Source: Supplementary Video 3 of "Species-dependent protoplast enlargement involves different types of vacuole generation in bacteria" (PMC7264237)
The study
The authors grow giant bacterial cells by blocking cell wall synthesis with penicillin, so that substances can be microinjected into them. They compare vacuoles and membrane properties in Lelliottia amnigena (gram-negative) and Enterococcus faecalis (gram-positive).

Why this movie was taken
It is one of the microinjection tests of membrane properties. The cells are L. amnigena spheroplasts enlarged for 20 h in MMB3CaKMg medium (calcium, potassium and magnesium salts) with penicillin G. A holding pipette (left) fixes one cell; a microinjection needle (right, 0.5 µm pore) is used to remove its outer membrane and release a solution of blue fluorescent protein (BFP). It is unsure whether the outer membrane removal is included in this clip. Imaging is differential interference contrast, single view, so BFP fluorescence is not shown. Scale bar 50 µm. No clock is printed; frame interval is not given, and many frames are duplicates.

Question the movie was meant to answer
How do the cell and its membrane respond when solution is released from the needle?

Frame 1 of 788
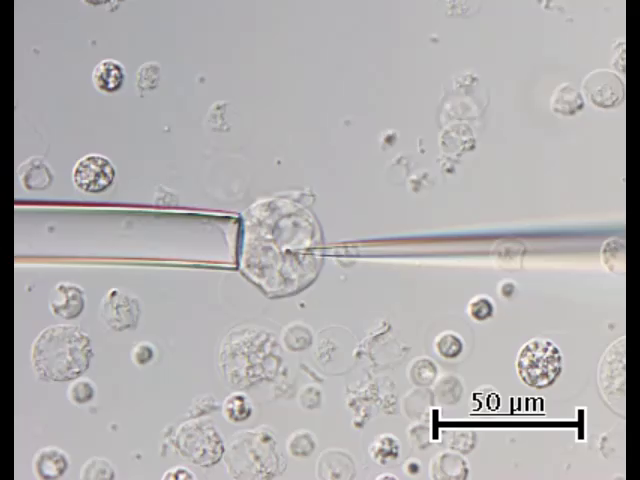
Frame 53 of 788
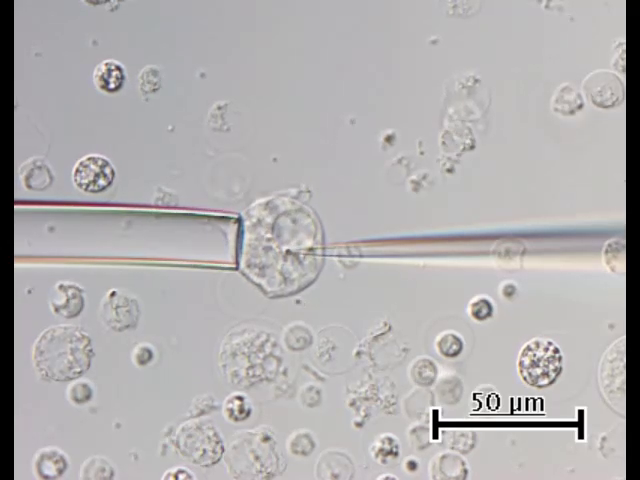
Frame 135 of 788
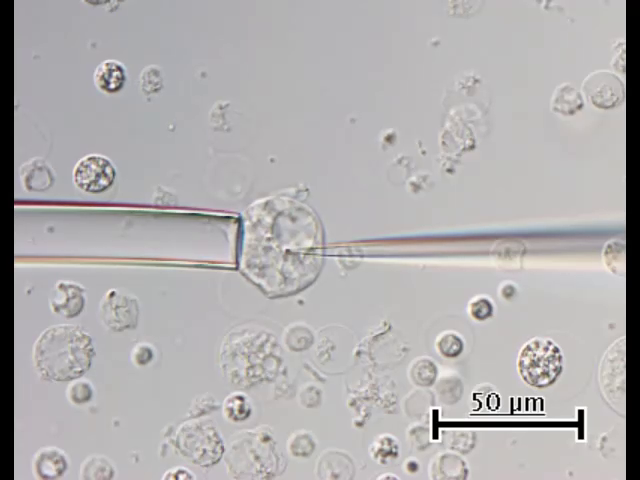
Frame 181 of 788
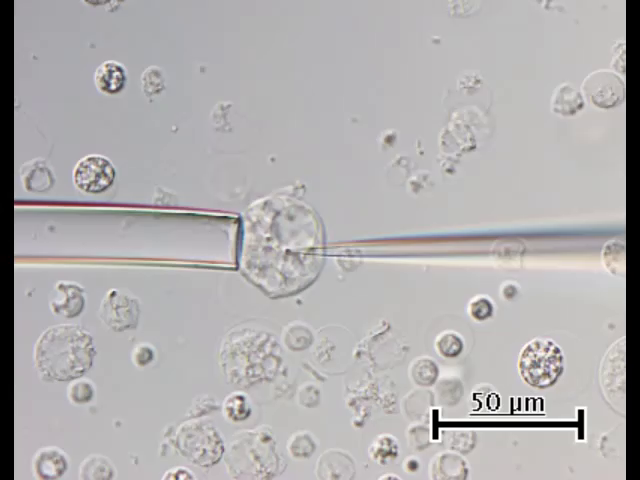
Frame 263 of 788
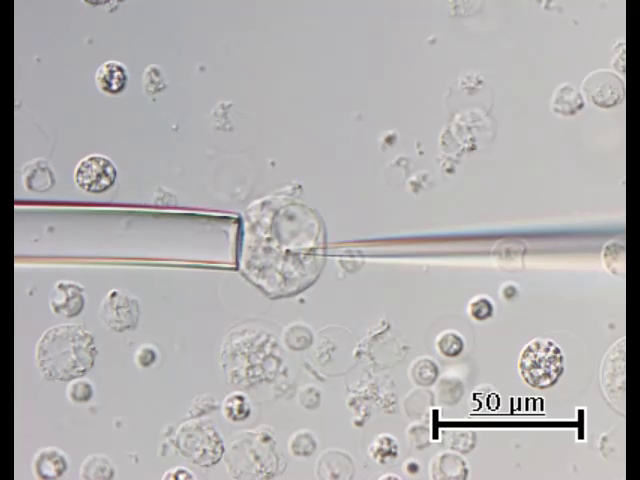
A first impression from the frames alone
One vacuole more than doubles its membrane area without visible rupture, so it needs a large membrane source. Seen: the vacuole widens from about 13 to about 20 µm, its rim stays smooth and closed, and no collapse or cytoplasm escape appears. If it is roughly spherical, its area grows about 2.4-fold and its volume about 3.6-fold. Known: a plain lipid bilayer tolerates only a few percent area strain. Inference: the membrane must be drawn from folds, flattened shape out of plane, small vacuoles, or a reservoir continuous with the inner membrane. No merging of small vacuoles is clearly seen, so the source is unexplained. A bacterial vacuole with this much spare membrane would be notable.

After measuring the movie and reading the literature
Needle inflates a vacuole inside a giant bacterium
In one giant wall-less bacterium, a fluid-filled bubble at a needle tip swelled to roughly twice its membrane area without bursting; the authors already report this swelling, and where the extra membrane came from remains untested.

The membrane source, the novel part of this finding, cannot be tested from the movie: there is no membrane dye, no z-stack and no view of first needle contact. What can be tested is the swelling, in one vacuole of one cell.

A giant, wall-less Lelliottia amnigena cell is held on a pipette while a needle tip rests against a large vacuole inside it. With 3.0 pixels per micrometre, the vacuole grows from about 13-13.6 to about 19.6-20 µm. Treated as a sphere, that is 2.2-2.3 times the area. The authors' own diameters, 13.9 and 18.8 µm, give 1.8 times, so 'about doubles' is safer than 'more than doubles'. Growth is gradual, and unguided kymographs show it too. A constant rate is not established: one size measure is steady, the other speeds up, and hand landmarks guided both. The rim stays smooth and closed. A focus change is unlikely, since the needle tip stays sharp, but only two of six neighbours gave a usable scale check.

The event is already in the source paper, shown in Fig. 8c, with a delivery rate and a description of the plasma membrane ballooning inward. Blue fluorescent protein is later seen in the isolated vacuole.

That membrane must be supplied is sound, because a bilayer cannot stretch this far (established knowledge). It is less puzzling than claimed. A pipette touching an artificial vesicle can grow internal vesicles from an attached lipid reservoir (PMC7441142). The cell type used here contains many small vacuoles.

One measurement goes beyond the paper: the cell's projected area rises about 15% (hand outline). This fits fluid coming from the needle and suggests that visible plasma membrane did not shrink to pay for the vacuole. The volume balance is only approximate, since the cell's apparent gain exceeds the vacuole's by about 20%. The area outside the vacuole falls about 10%, which leaves room for small vacuoles contributing; compression prevents counting them.

The other three movies show no second case (0 of 3). They differ in needle placement, medium or species, so they neither replicate nor refute it. The clip starts with a vacuole already 13 µm wide, so injection into an existing vacuole is not excluded, and the authors found the finished vacuole unconnected to the plasma membrane.

Verdict: swelling confirmed and already published; the need for a membrane supply is supported by inference; its source is unknown. A membrane-dye z-stack from first needle contact, in several cells, would decide.

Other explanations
1) Focus moving to the equator (about 0.05). Against: needle tip stays sharp in place; the outline is pushed out. The neighbour test is weak: only 2 of 6 matched well (r 0.95, 0.99), with scale 1.01 and 0.92; four poor matches (r 0.39-0.76) gave 0.94-1.05. All are small next to the vacuole's 1.5. 
2) A flattened body rounding up (about 0.07 as sole cause). Near-round at frame 1 (13.2 x 12.3 µm); constant area would need a body about 25-32 µm tall along the view (my estimate from a check and the paper's diameters), near the whole cell depth. On the authors' diameters the lower figure would just fit, so a partial share is not excluded without a z-stack. 
3) Fusion of small vacuoles (about 0.3 as a major contributor). For: abundant small vacuoles; projection outside the vacuole falls from about 579 to 518 µm². Against: no clear merging. Not testable because the codec hides detail. 
4) Injection into a pre-existing vacuole rather than an invagination (about 0.3). The clip cannot exclude it. 
5) Osmotic swelling (about 0.1). Tip contact and BFP content favour direct filling; osmolarity is not given in the passages read.

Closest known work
Nearest overall: PMC7264237 (opened, source): same event, size, rate and a proposed invagination; lacks an area budget and a cell-outline measurement. Nearest for the membrane question: PMC7441142 (passages opened): a pipette touching a giant lipid vesicle and streaming calcium solution makes fluid-filled internal vesicles, lipid drawn from an attached multilamellar reservoir, ending when it is used up or flow stops; differs in being pure lipid, calcium dependent and remaining connected. PMC9944300 (passages opened): model of endothelial giant vacuoles as inverse blebs buffered by membrane reservoirs; different cell and pressure source. PMC7582836 (passages opened): review from the same group, medium effects on membrane flexibility, no area source in the passages returned. PMC10859933 (abstract only): osmotic area regulation in vesicles. Left as new: only that the cell outline enlarges together with the vacuole, in one cell.

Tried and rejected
Automatic polar tracking without landmarks locked onto the plasma membrane early and gave a false 16.5 µm start; replaced by landmark-guided tracking, which is less independent. The cell outline was only hand-digitised. Counting small vacuoles was abandoned because compression changes local detail abruptly. Focus drift was tested on six neighbours, only two usable. Vacuole sizes in the other movies were not measured. Searches for membrane reserve in bacterial spheroplasts gave no direct match.

